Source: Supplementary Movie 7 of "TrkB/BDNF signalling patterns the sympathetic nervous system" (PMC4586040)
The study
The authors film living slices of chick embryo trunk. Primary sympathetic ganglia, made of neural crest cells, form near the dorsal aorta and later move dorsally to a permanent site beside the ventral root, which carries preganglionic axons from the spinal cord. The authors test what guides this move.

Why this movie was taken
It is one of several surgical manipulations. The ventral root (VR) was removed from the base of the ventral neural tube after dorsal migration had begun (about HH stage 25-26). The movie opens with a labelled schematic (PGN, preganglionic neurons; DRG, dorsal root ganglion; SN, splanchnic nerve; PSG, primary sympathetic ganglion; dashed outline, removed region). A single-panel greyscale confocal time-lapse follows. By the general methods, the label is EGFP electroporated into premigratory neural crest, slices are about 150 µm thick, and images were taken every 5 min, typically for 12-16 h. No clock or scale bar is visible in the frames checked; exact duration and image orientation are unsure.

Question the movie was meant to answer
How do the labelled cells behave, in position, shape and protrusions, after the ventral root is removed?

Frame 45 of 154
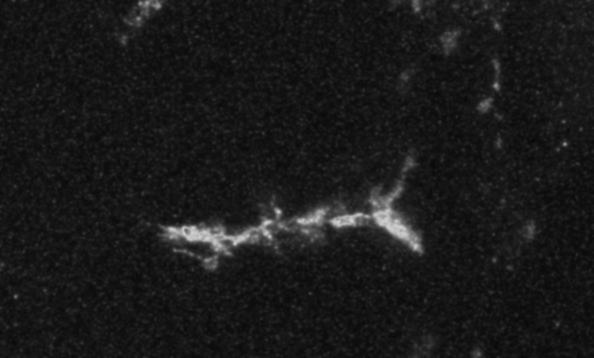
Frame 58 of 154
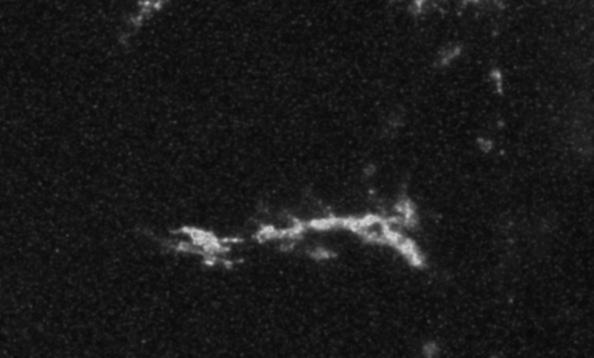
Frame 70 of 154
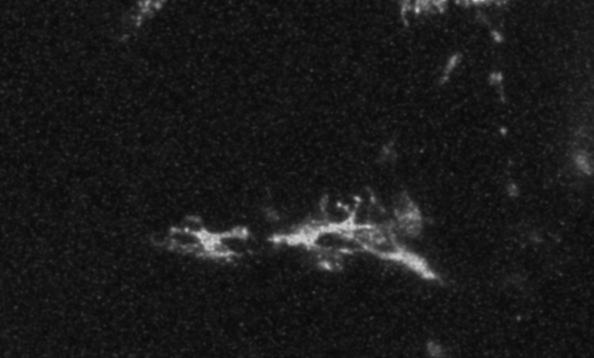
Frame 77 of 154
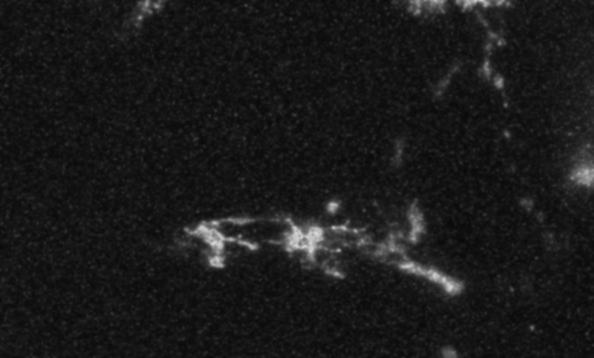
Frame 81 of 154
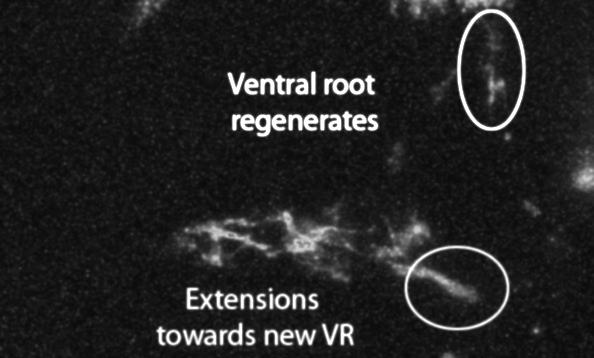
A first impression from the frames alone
Faint labelled bodies descend toward the sympathetic chain, against the expected direction. Seen: two faint, sometimes elongated bodies lie between the mass and the chain. The nearer one moves toward the chain between about frames 44 and 70, then nearly stalls above it. The farther one moves the same way more slowly but persistently to about frame 138. Neither follows the regenerating root. Inference: they may be late ventrally migrating crest cells, glial precursors, or cells freed by the surgery and drawn to the ganglion. If so, the ganglion is receiving cells or signals while its own members are failing to move dorsally. The nearer body's slowing falls close to the time the root strand appears, which may be coincidence. The notes do not describe this population.

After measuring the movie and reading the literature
Two faint cells move down, neither reaches ganglion
In one chick slice with its ventral root cut out, two of two faint labelled bodies beside the nerve path move down faster than the sagging tissue around them, but neither reaches the stalled sympathetic ganglion and what they are is unknown.

What could not be tested comes first. There is no marker for these cells, no depth information, no fixed mark beside them and no matched intact slice. Their identity and the cause of their movement are unknown, and everything rests on two bodies in one slice.

When the ventral root is cut out of a chick trunk slice, the sympathetic ganglion stalls. The first reader saw two faint labelled bodies coming down toward it. They are there: above noise, continuous from frame to frame and changing shape.

The tissue also moves down. Puncta of the old root, the edge of the dorsal mass and the ganglion shift by about 0.04-0.9 px per real frame. This accounts for roughly half of each body's displacement. Even so, two of two bodies beat the fastest reference for part of the movie: the near one by 2.7-3.1 px per frame in frames 44-60, the far one by 1.1-2.0 in 70-99 and 0.5-0.8 afterwards. The far body's early travel is little more than drift. After frame 70 the near body rests in the tissue. The reference lies 50-100 px to the side, so the correction is approximate.

Several results speak against homing. The near body closes from 76 to 42 px of the ganglion by frame 60-66, but the gap re-opens to 70 px at frame 138, and neither body arrives. Only 58 of its 92 steps are downward. The two bodies begin as the ends of one faint streak that parts, so they may not be independent. In the root-transection movie two of two isolated bodies keep their height. In the repositioned-root movie the detached cells come out of the ganglion. Three unoperated movies showed none, but their harsh contrast could hide faint cells.

A third body, not in the first note, runs down the old root line ahead of the regrowing strand.

Fig. 3f prints the two bodies unlabelled, and I found no comment on them in the text. Fig. 5 and Supplementary Fig. 1 do not address them. The nearest known biology is that Schwann cell precursors reach mouse sympathetic ganglia along motor nerves, and removing those nerves cuts the supply. Late crest or Schwann-precursor cells are the likeliest identity (about 0.45); loosened cells or debris-carrying phagocytes remain open.

Verdict: movement real but overstated, target unsupported, identity untested. A Sox10, HNK-1 and macrophage stain with a fiducial beside the root bed would decide.

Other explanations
1. Tissue drift alone (0.05). Explains about half the displacement and all of B's after frame 70; excluded for B in 44-70 and, less strongly, A in 70-138 by the reference ranges. Weakness: the reference lies 50-100 px to the side.

2. Phagocytes carrying EGFP debris after surgery (0.2). For: debris lies on the old root line, shapes change, three wanderers. Against: nothing specific; untested.

3. Surgically loosened cells or fragments wandering without a cue (0.25). For: A and B begin as one streak that parts in opposite directions; B takes only 58 of 92 steps downward and ends no closer to the chain. Against: A is persistent (76 of 99 steps, though drift adds to this).

4. Recruitment by a ganglion signal (0.03). For: net direction, and the gap narrowing from 76 to 42 px in frames 44-66. Against: gap re-opens, no arrival, 0 of 2.

5. Succession of objects crossing focus (0.02). Against: continuous views; B is faint and fast at 55-60, so a hand-over there is not fully excluded.

6. Stall caused by root regrowth: B slows at 60-70, before a clear strand (about 75 on). Untested; probably coincidence.

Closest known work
Nearest: PMC11329663 (opened, passages). Mouse motor-nerve-associated Schwann cell precursors supply sympathetic ganglia after the first crest seeding; motor nerve ablation sharply reduces SOX10+ delivery and misplaces sympathoblasts. Same: late crest derivatives moving toward ganglia, motor nerve removed. Differs: mouse, genetic, marker-based sections, precursors stay on nerves. What is left as new here: a live, unmarked, n=1 view of 2 off-nerve bodies; body C on the old root line fits the known route better.

PMC2131750 (opened, passages): labelled crest derivatives in chick ventral roots at HH25, and motor neuron somata entering roots when boundary caps are disturbed. Same region and stage; no live descent.

PMC4586040 (source, opened). PMC2238753, PMC6240312, PMC7873084, PMC3445819: title and abstract opening only, not opened. Six searches found no live report of off-nerve labelled cells descending to a stalled ganglion; coverage is limited to open papers.

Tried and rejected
Phase correlation of empty tissue for drift: locks on fixed noise. Automatic tracking of puncta: hijacked by body C; an unconstrained ridge jumped; replaced by seeded constrained ridges, which depend on hand-set guides. Hand-over between objects for B: not supported. Cell division as origin of A and B: no division figure seen, and a held title interrupts it. Earlier statement that B sits 60-75 px above the chain: corrected to 42-99 px. A chain-top edge under the bodies was tried as a closer drift reference; it is disturbed by protrusions and by the bodies themselves, so not used.

